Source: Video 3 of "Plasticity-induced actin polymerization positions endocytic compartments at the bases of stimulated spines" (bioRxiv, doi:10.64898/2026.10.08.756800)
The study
The authors image endosomes and lysosomes in dendrites of cultured rat hippocampal neurons and track single particles, to ask how these compartments behave around a dendritic spine given a plasticity-inducing stimulus (structural long-term potentiation, sLTP).

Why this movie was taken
It is the late endosome example in a set covering four markers. White spots are Rab7-mEmerald (late endosomes), background-subtracted and thresholded. The neuron also expresses tdTomato, a cytosolic fill used to identify shaft and spines; the white outline is probably drawn from it. Left (Pre) and right (Post) are separate recordings of the same dendrite before and after stimulation, played side by side. The blue circle marks the uncaging site, about 1 µm from the target spine head, where a 405 nm laser released caged glutamate (MNI) at 0.5 Hz for 2 min between the recordings. Spinning disk confocal or widefield (not specified for this movie), nominally 20 frames per second; clocks run from 0 to about 20 s. Scale bar 5 µm.

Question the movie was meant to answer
Where are Rab7 endosomes in this dendrite, and how do they move, before and after stimulation of one spine?

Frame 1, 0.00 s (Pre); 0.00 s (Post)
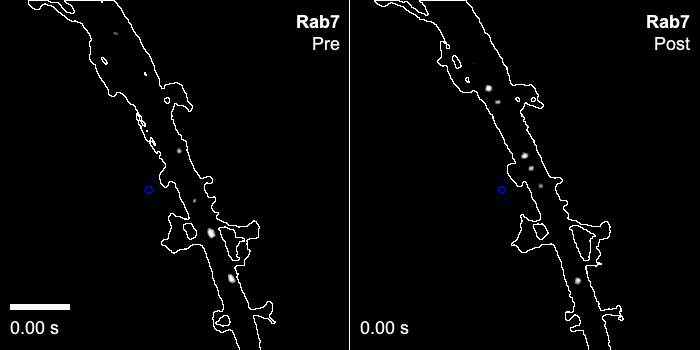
Late endosomes in this dendrite carry internalised receptors and other membrane proteins toward degradation. Rab7, a small GTPase, marks them when GTP-bound and recruits effectors that link them to dynein or kinesin and support fusion with lysosomes. Dendritic microtubules have mixed polarity in the shaft, so either motor can in principle carry an endosome toward or away from the soma. Spines are actin-rich and entered only briefly by microtubules, so large endosomes usually stay in the shaft.

Glutamate uncaging activates receptors on one spine, and in sLTP the resulting NMDA-receptor calcium entry drives actin remodelling and spine growth. The target is probably the short protrusion about 1 µm from the uncaging site. Its outline bulges about 0.5 µm² larger after stimulation, the largest local gain along this dendrite, as expected if the spine grew; two thresholded outlines cannot prove it.

At the start of each recording, Rab7 marks only a handful of discrete endosomes, all within the shaft and none clearly in a spine head; thresholding may hide dimmer ones. Before stimulation, the two brightest lie beyond the target, where the shaft narrows, probably away from the soma. Afterward, three sit in the shaft near the target's base. With so few endosomes, one snapshot cannot distinguish recruitment from ordinary traffic, and motility cannot yet be judged.

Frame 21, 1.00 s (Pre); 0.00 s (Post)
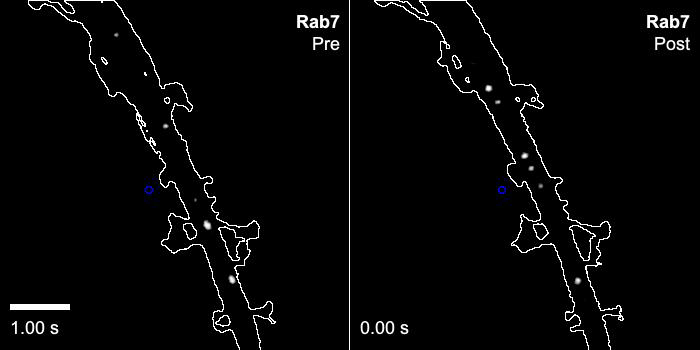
Even before stimulation, late endosomes here switch between pausing and fast directed transport. One Rab7 endosome in the mid-shaft creeps for about 0.4 s, then accelerates along the dendrite toward its thicker end, probably the soma, covering about 2.3 µm within the second. It nearly fades at 0.6 s, probably by dropping below threshold through motion or defocus, but the spots before and after fit one track.

The brighter endosome beyond the target barely moves until the last 0.2 s, then shifts about 0.6 µm the same way. Such abrupt, persistent steps point to motors engaging microtubules rather than diffusion. Dynein is a plausible driver, though mixed-polarity microtubules leave kinesin possible. The second bright endosome, farthest from the probable soma, and a dim one nearer the target only jitter, so they are perhaps tethered or held by opposing motors.

None enters a spine. The Post recording is still held at 0.00 s, so its unmoving endosomes say nothing about motility after stimulation.

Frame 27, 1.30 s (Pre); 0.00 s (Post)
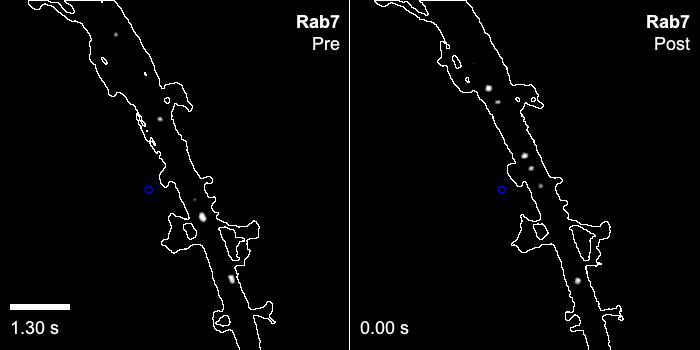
Two late endosomes are now running together toward the thicker, probably somatic end of the unstimulated dendrite. The mid-shaft Rab7 endosome continues its run, and the brighter one beyond the target keeps going after its abrupt start. Each covers about 0.75 µm in 0.3 s, roughly 2.5 µm/s, advancing at every time point without reversing. The bright distal endosome and the faint ones stay nearly in place, so the whole dendrite is not drifting.

This sustained motion strengthens the case for microtubule motors. The speed is at the fast end of what is reported for dynein-driven endosomes in neurons, though direction alone cannot exclude kinesin on oppositely oriented microtubules. The matching speeds suggest similar motor engagement, despite the difference in brightness.

The brighter endosome closes on a faint Rab7 spot but remains about 1.6 µm away, so no contact or fusion is seen. Both runners stay in the shaft. Post is still held at 0.00 s.

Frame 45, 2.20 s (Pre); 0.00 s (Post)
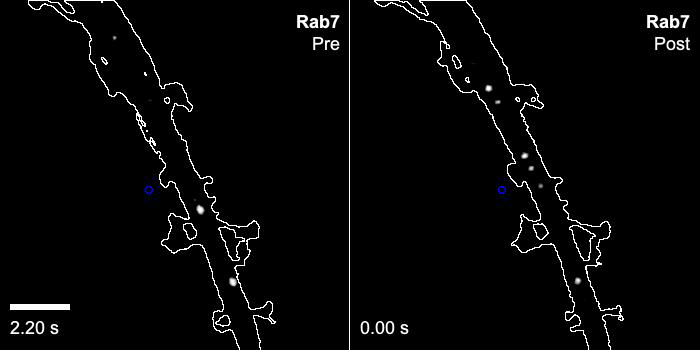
The synchrony between the two runners breaks: each late endosome in the unstimulated dendrite now seems governed by its own motors and local surroundings. The mid-shaft Rab7 endosome keeps heading toward the probable soma at about 2 µm/s until 1.7 s, then drops to or below threshold. A very faint spot at 2.20 s lies where continued travel would put it, so it is probably the same endosome.

The brighter endosome nearly stops at 1.4 s, gaining only about 0.1 µm in 0.4 s, then resumes at close to 0.9 µm/s. It never reverses, which suggests a brief loss of motor engagement, opposing motors or local obstruction. It closes to about 0.9 µm from the stationary faint Rab7 spot, still without contact.

The bright distal endosome creeps about 0.2-0.3 µm the opposite way, more than "jitter" but possibly only movement within a tether. The faint spot's fixed position argues against whole-dendrite drift. No spine entry occurs, and Post remains held.

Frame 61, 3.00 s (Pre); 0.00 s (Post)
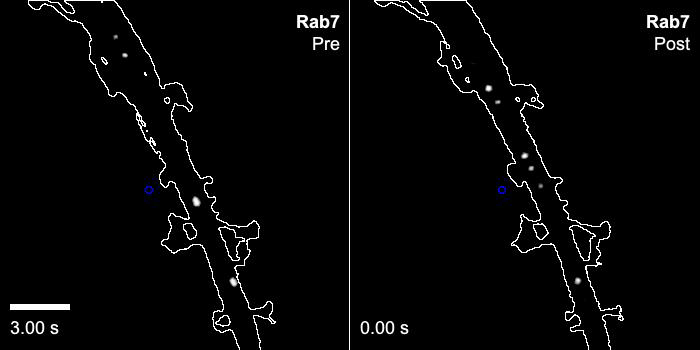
The mid-shaft late endosome is in its fastest run yet, which supports linking it to the very faint Rab7 spot at 2.20 s. It covers about 4.3 µm toward the probable soma by 3.00 s without reversing, averaging roughly 5 µm/s and about doubling its earlier speed. That is fast for a single motor type on an endosome; several motors working together or low drag probably contribute. Its brightening may be a return to focus, since little new Rab7 could load this quickly.

The brighter endosome advances about 0.75 µm while slowing. Its signal stretches toward the faint stationary spot by 2.40 s, then the two are no longer separable. They may have docked or fused, as late endosomes can, but simple overlap or loss of the faint spot below threshold would look the same.

This endosome has neared the target's base before any stimulation, so later proximity alone cannot show recruitment. The distal endosome stays put, and Post remains held.

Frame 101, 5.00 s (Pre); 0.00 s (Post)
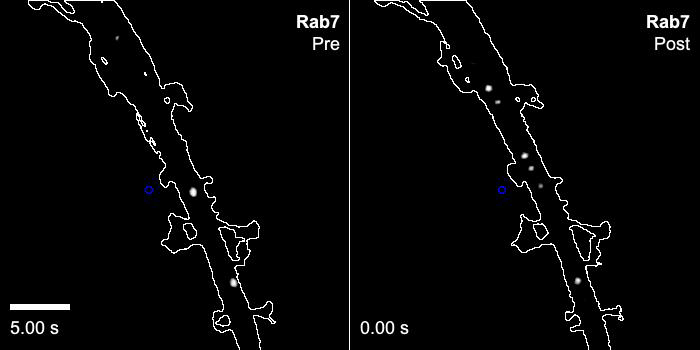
The brighter late endosome advances toward the target's base in this unstimulated dendrite, now slowing almost to a stop. It covers about 0.5 µm by 3.60 s, then only about 0.3 µm over the next 1.4 s. From 3.4 s its Rab7 signal draws out on the side away from the probable soma, and by 4.0-4.2 s a faint spot is resolved there as a separate body, within about 0.3 µm of where the faint neighbour sat before the overlap. The simplest reading is that the bright endosome slid past its neighbour rather than fusing with it. A tubule pulled from an anchored contact and then pinched could look similar, but would have to end at the neighbour's old place.

The two overlap again from 4.3 s, and by 5.00 s only one compact spot is seen, so the faint one has probably caught up or dropped below threshold.

The fast mid-shaft endosome is gone by 3.40 s. It may have left focus or run into the dim endosome further along, but that one does not brighten; it fades and returns near the same place, so visibility here is unreliable.

The distal endosome stays put, probably tethered. None enters a spine, and Post remains held.

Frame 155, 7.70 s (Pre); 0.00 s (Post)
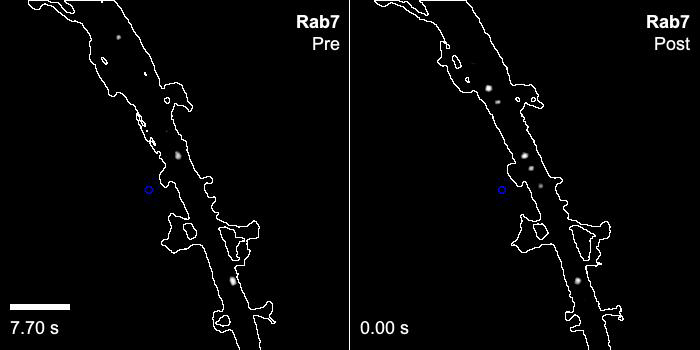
The late endosome that had almost stopped near the target's base now resumes its run, so the stall was a pause rather than a stable anchoring. It moves about 3.2 µm toward the probable soma without lasting reversal, at roughly 0.9 µm/s on average until 6.4 s and then near 1.5 µm/s. That pattern fits a motor team regaining traction, perhaps as opposing motors or a local obstacle let go, though Rab7 cannot show which.

At 5.2-5.3 s a faint Rab7 spot separates from its leading side and runs ahead at about 1.8 µm/s, reaching about 1.8 µm in front by 6.0 s before dropping below threshold. It is most likely the faint neighbour overtaking, which argues against lasting fusion; a fragment leaving the bright endosome is also possible.

As it speeds up, the bright endosome passes the target's base and stays in the shaft. Before stimulation, then, this spine neither captures nor diverts it, a useful baseline for Post. Its signal halves by 7.70 s while the distal endosome stays bright, so this is probably defocus rather than bleaching.

The distal endosome stays essentially in place, still consistent with tethering. Post remains held.

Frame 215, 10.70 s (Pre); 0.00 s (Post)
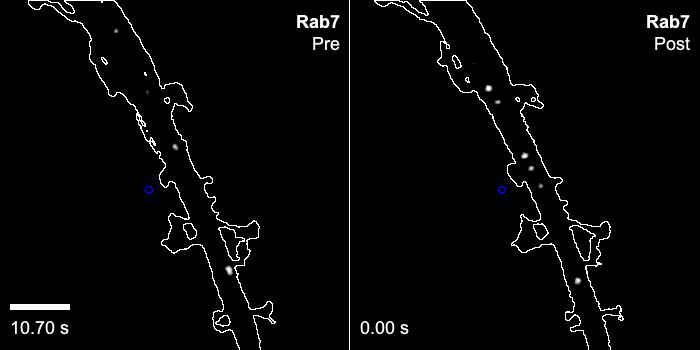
The bright late endosome's run ends in a second pause, this time in the shaft about 2-3 µm past the target's base, so its transport proceeds in bouts. It covers roughly 0.5 µm by 8.2 s, slows, and barely moves from 8.7 s on. Stalling here without stimulation shows that an endosome can stop near this spine during ordinary traffic.

The distal endosome, earlier judged "probably tethered", now creeps about 0.9 µm toward the probable soma, with its largest step in the last 0.5 s. A firm tether is therefore unlikely; a weak or opposed motor team that is starting to win fits better.

A very faint Rab7 endosome, visible again ahead of the stalled one, travels about 3.3 µm the same way: fast until about 8.6 s, paused for just over a second, then moving again. It reappears where the faint spot that pulled ahead at 5.3-6.0 s would be if it had kept going at about 1.6 µm/s, so it is probably the same endosome, though the gap in visibility leaves room for a second one. It keeps moving while its brighter companion stalls, so the pause is specific to one endosome rather than to this stretch of shaft. None enters a spine, and Post remains held.

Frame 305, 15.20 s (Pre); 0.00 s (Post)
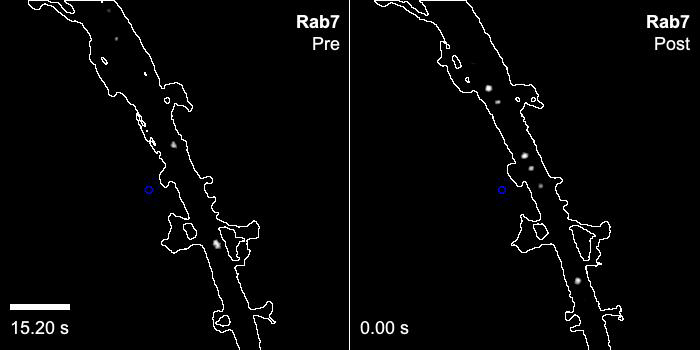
The distal late endosome is now clearly a transported one: it advances about 2.4 µm toward the probable soma in bouts. It moves near 1 µm/s at first, slows and hardly shifts from 12.2 to 13.7 s, then resumes at about 1 µm/s. This strengthens the case for an intermittently engaged motor team over a lasting tether. The endosome stalled past the target instead slips back a few tenths of a micrometre and returns, as expected from opposing motors or a loose hold.

The faint Rab7 endosome keeps heading somaward, reaching roughly 3.5 µm/s before overlapping the dim endosome in the thick shaft by 13.0 s. Two spots are resolved again by 13.7 s, and by 15.2 s one has moved on while the other stays behind. The simplest reading is a slowed passage or brief contact without full fusion, though identities could have swapped. Overlap alone, as suspected earlier, cannot show fusion.

No endosome enters a spine, and Post remains held.

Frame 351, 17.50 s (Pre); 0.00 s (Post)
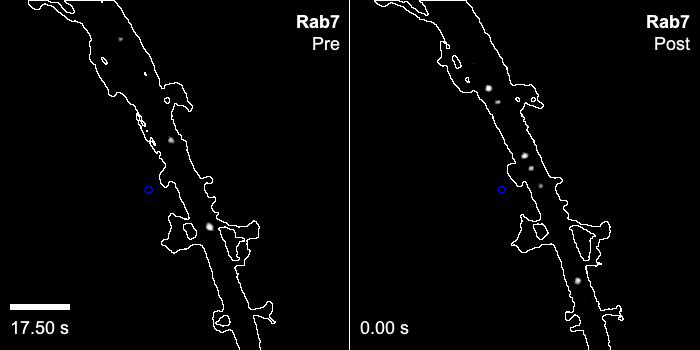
The distal late endosome is committed to a net run toward the probable soma, still delivered in bouts. It advances about 1.5 µm with no lasting reversal: near 0.7 µm/s until 16.4 s, barely moving until about 17.3 s, then above 2 µm/s in the last 0.2 s. This pause is shorter than the last and its restart faster, probably because more dynein engages or resistance drops, though Rab7 reports neither motors nor load. It now follows the route the first bright endosome took toward the target's base, so unstimulated traffic alone sends successive endosomes past this spine.

The endosome stalled beyond the target gains about half a micrometre by 16.0 s and then holds, so its motors still engage now and then.

In the thick shaft, the leading faint endosome, having passed its companion, runs on toward the probable soma at about 2 µm/s and reaches the edge of the field by about 15.7 s. Leaving its companion behind confirms that their overlap was a crossing, not a lasting fusion. The companion drifts slowly, mostly across the shaft.

No spine entry is visible, and Post remains held.

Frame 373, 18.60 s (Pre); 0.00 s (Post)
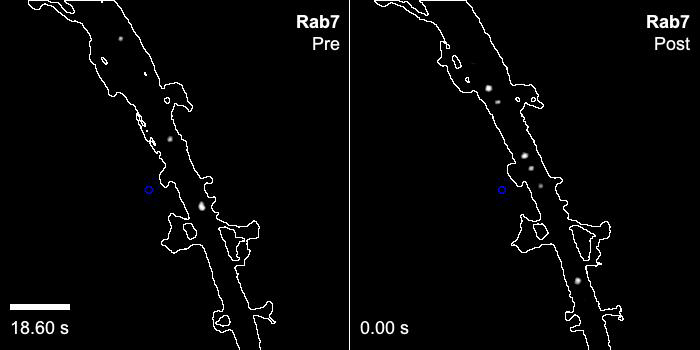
The distal late endosome's fast run carries it toward the target's base, then ends in another abrupt pause. It covers about 1.7 µm toward the probable soma by 18.2 s, at roughly 2-2.5 µm/s and without reversing, then gains only about 0.1 µm over the next 0.4 s. This is its fastest sustained run yet, in the range of the first bright endosome's early run. The same endosome therefore crept, paused and then ran, so its motor engagement or local resistance changed within seconds while its cargo load probably did not.

It stops about 2 µm short of the target's base. Nothing singles out the spine as the cause, since this endosome has already paused farther out. Microtubule crossings, mitochondria or opposing kinesin are possible obstacles, but none is labelled.

The endosome beyond the target and the dim one in the thick shaft hold their places. No endosome enters a spine, and Post remains held.

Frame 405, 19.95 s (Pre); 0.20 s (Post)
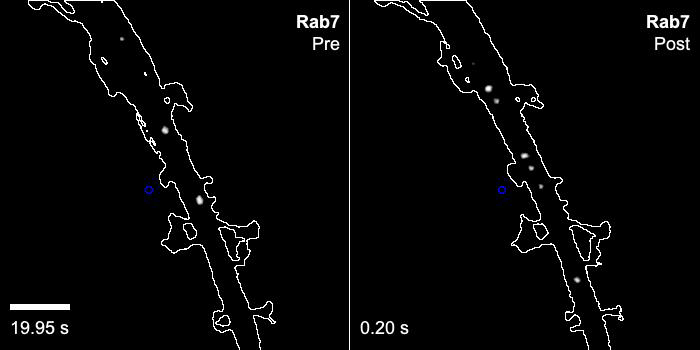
Late endosome traffic in the unstimulated dendrite ends as it began, with independent, stop-and-go movement toward the probable soma. The distal endosome leaves its pause only to creep, gaining about 0.55 µm at roughly 0.4 µm/s and ending about 1.5 µm short of the target's base. The endosome stalled beyond the target gains about 0.2 µm by 19.70 s, then steps about 0.6 µm in the last 0.2 s, near 3 µm/s. After some 11 s of pausing and creeping, it restarts as abruptly as the first runs did, so it was waiting for motors to engage or an obstacle to clear, not permanently held. Its brightening with the step is probably a return to focus. The dim endosome in the thick shaft stays put.

Pre closes with no visible spine entry, and Post has now begun. In its first 0.2 s the Rab7 endosomes near the target's base barely move. None is in a fast run, but pauses before stimulation lasted far longer, so this cannot yet indicate capture. At least two minutes separate the recordings, so endosomes cannot be matched between them.

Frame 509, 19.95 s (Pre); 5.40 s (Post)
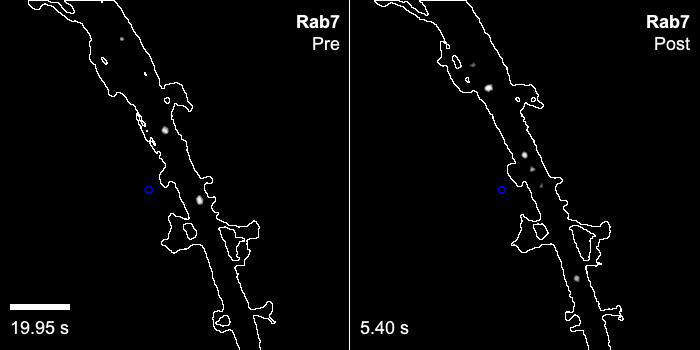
After stimulation, three late endosomes are holding their places in the shaft beside the target's base, while traffic elsewhere is sparse. Over 5.2 s these Rab7 endosomes, spread across about 3 µm, shift by no more than roughly 0.1-0.2 µm, with no run or spine entry. Calcium signalling or actin remodelling could weaken motor transport or strengthen anchoring here, but that is a guess: pauses before stimulation lasted longer than this, and the endosome farther out also stays nearly still, so the quiet is not confined to the target. The farthest of the three dims, probably through defocus.

In the thick shaft, a dim endosome approaches its brighter, nearly stationary neighbour. It closes from about 1.2 to 0.9 µm by 1.0 s, holds until 2.8 s, then overlaps it by 4.6 s as a shoulder; at 5.40 s only one compact spot is resolved. Docking or the start of fusion is plausible, but overlap within the resolution limit remains possible. Motors can therefore still move some endosomes after stimulation.

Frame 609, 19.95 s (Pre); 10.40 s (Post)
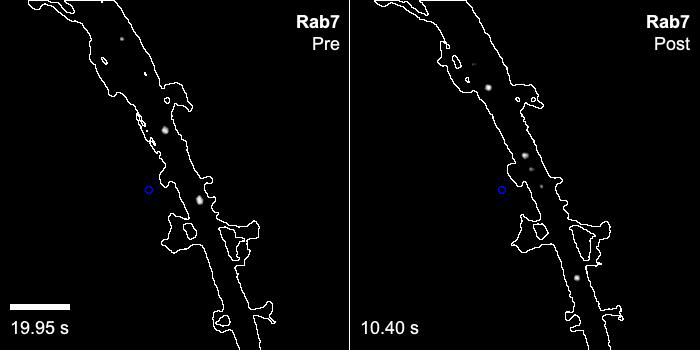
Fast endosome transport still works in this dendrite after stimulation. At 5.6 s a late endosome separates from the bright thick-shaft one on its somatic side, crosses the dim endosome further along by 5.9 s, and runs out of the field toward the probable soma by about 8.2 s. It covers roughly 7.4 µm in 2.4 s, in bursts of 5-6 µm/s (5.7-6.2 and 6.9-7.4 s) with slower stretches between, in the range of the fastest run before stimulation. Motors and tracks are therefore not shut down dendrite-wide.

The runner leaves from the spot that the approaching dim endosome had just merged with, and the bright one stays behind. The overlap I thought might be docking was therefore probably a passage, or at most a contact of about a second, not a stable fusion.

The three Rab7 endosomes beside the target's base still shift by only about 0.1 µm, with no spine entry. Their quiet now exceeds 10 s, comparable to the longest pauses before stimulation. Local anchoring is plausible, but the farther endosome also only wanders about 0.3 µm and returns, so stillness is not unique to the target.

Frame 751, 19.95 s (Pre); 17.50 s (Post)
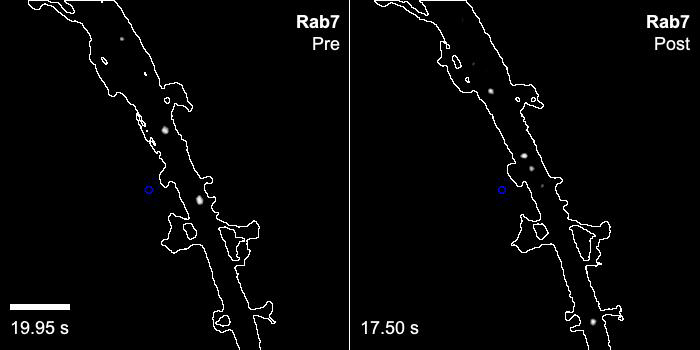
The farther late endosome leaves its long pause by changing direction: it first moves about 0.8 µm toward the probable soma (10.3-11.0 s), returns to its starting place by about 11.6 s, then runs the other way, the first clear sustained outward run in either recording. It covers about 3.8 µm between 12.6 and 15.2 s, in bursts with short pauses, then slips back about 0.3 µm and holds. A start one way and a run the other on one endosome fits opposing motors, or one motor switching between oppositely oriented microtubules; dynein alone can support movement both ways for dendritic late endosomes [PMC10035078]. One reversal cannot show that stimulation redirected traffic. It stops in the shaft between two small protrusions without visibly entering either.

The three Rab7 endosomes beside the target's base still shift by no more than about 0.1 µm, now for over 17 s. Their neighbour's departure weakens my earlier argument that the quiet was not confined to the target, and makes local retention more plausible. The bright thick-shaft endosome, however, also moves only about 0.4 µm, mostly after 15 s, and three endosomes in one dendrite remain a small sample.

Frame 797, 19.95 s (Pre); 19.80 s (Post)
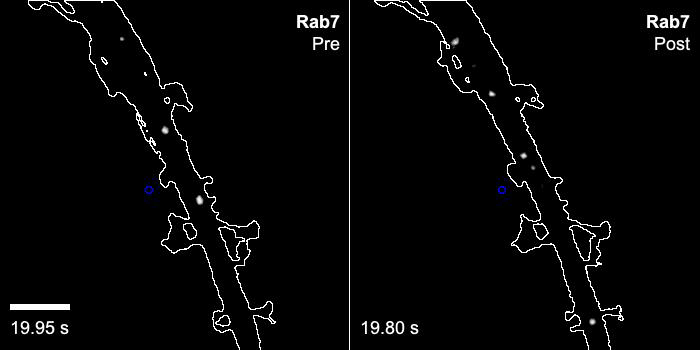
A bright late endosome enters from the probable soma side and runs away from it, the second sustained outward run after stimulation. It covers about 2.4 µm between 17.9 and 18.4 s, at roughly 4-5 µm/s, then nearly stops and creeps about 1 µm further by 19.80 s. Kinesin is a plausible driver, but dynein on an oppositely oriented microtubule is not excluded. Its Rab7 signal becomes irregular as it slows at the shaft edge near a small protrusion. This could be a deforming membrane, clustered endosomes or defocus, and no spine entry is visible.

All three endosomes beside the target's base hold position for nearly 20 s; the faintest flickers near threshold but stays in the same place. Stillness there alongside fast traffic elsewhere fits local retention. Actin is a reasonable candidate, because actin patches at spine bases slow or stop dendritic lysosomes in other work [PMC6669925], but none is labelled here and altered motor engagement would look the same. Before stimulation, endosomes passed or paused past this spine while running mostly somaward. With so few endosomes and no unstimulated repeat in this movie, neither retention nor the outward runs can be attributed to sLTP.

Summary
Late endosomes move along the dendritic shaft in bouts, probably as microtubule motors engage, stall and oppose one another. Before stimulation, sustained runs went toward the thick, probably somatic end. A mid-shaft Rab7 endosome moved at about 2-5 µm/s (0.4-3.0 s). A bright endosome paused short of the target's base, ran past it (5.0-7.7 s), then stalled beyond it from about 8.7 s before stepping onward at 19.7 s. A faint neighbour crossed the bright one and ran ahead of it. The distal endosome barely moved for 8 s, then advanced in bouts, ending about 1.5 µm short of the base at 19.95 s.

After stimulation, three endosomes stayed beside the target's base for nearly 20 s, shifting only about 0.1 µm; the faintest merely flickered. Traffic continued elsewhere: one ran somaward (5.6-8.2 s), one made a short somaward excursion and then ran outward (12.6-15.2 s), and another entered and ran outward (17.9-18.4 s). No spine entry was visible.

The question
The movie answers partly. It clearly shows where detectable Rab7 endosomes are: sparse, in the shaft, and none clearly in a spine (0.00, 15.20 and 19.95 s Pre; 0.00 and 19.80 s Post). It also shows intermittent, directed movement in both recordings. Before stimulation, endosomes passed or paused near the target (3.00, 7.70, 15.20 and 19.95 s). Afterward, three held position beside it while others moved (compare 0.20 and 19.80 s Post). The target's outline is about 0.5 µm² larger in Post, consistent with spine growth but resting on two thresholded outlines.

Whether stimulation caused the stillness is not answered here. The endosomes' arrival was not recorded, they cannot be matched across the gap, and one dendrite gives few tracks. A second Rab7 dendrite from the same set (Video 8) shows the same contrast: endosomes ran past the target before, and two sat still near it after, although a third farther away was also still. In a mock-stimulated dendrite marked with Rab4 (Video 6), many endosomes kept moving afterward, yet one beside the target stayed nearly still both before and after. Stillness near a spine is therefore suggestive, not diagnostic.

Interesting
1. Three endosomes stayed beside the target while others ran. This could mean local anchoring or reduced motor engagement; actin patches at spine bases slow dendritic lysosomes in other work [PMC6669925]. Confidence is high in the stillness, low in its cause. Image continuously through uncaging, with sham uncaging and NMDA-receptor block, then perturb actin.

2. Two outward runs followed stimulation, whereas earlier sustained runs were somaward. Motor balance might shift, or chance might explain it, since dendritic late endosomes move both ways and dynein supports both directions [PMC10035078]. Confidence is high in direction relative to the thick end, low in a stimulation effect. Compare many dendrites with sham repeats, and inhibit kinesin or dynein while mapping microtubule polarity.

3. Overlapping endosomes kept coming apart. A faint spot appeared behind the bright endosome at 4.0-4.2 s and ahead of it at 5.3-6.0 s; a runner crossed the dim thick-shaft endosome (13.0-15.2 s); and another left the bright thick-shaft endosome at 5.6 s Post, right after an apparent merger. These look like passages on separate tracks or brief contacts, not stable fusion. Confidence is high that two spots separate each time, moderate in their identities. Label two endosome populations in different colours, with a content-mixing reporter.

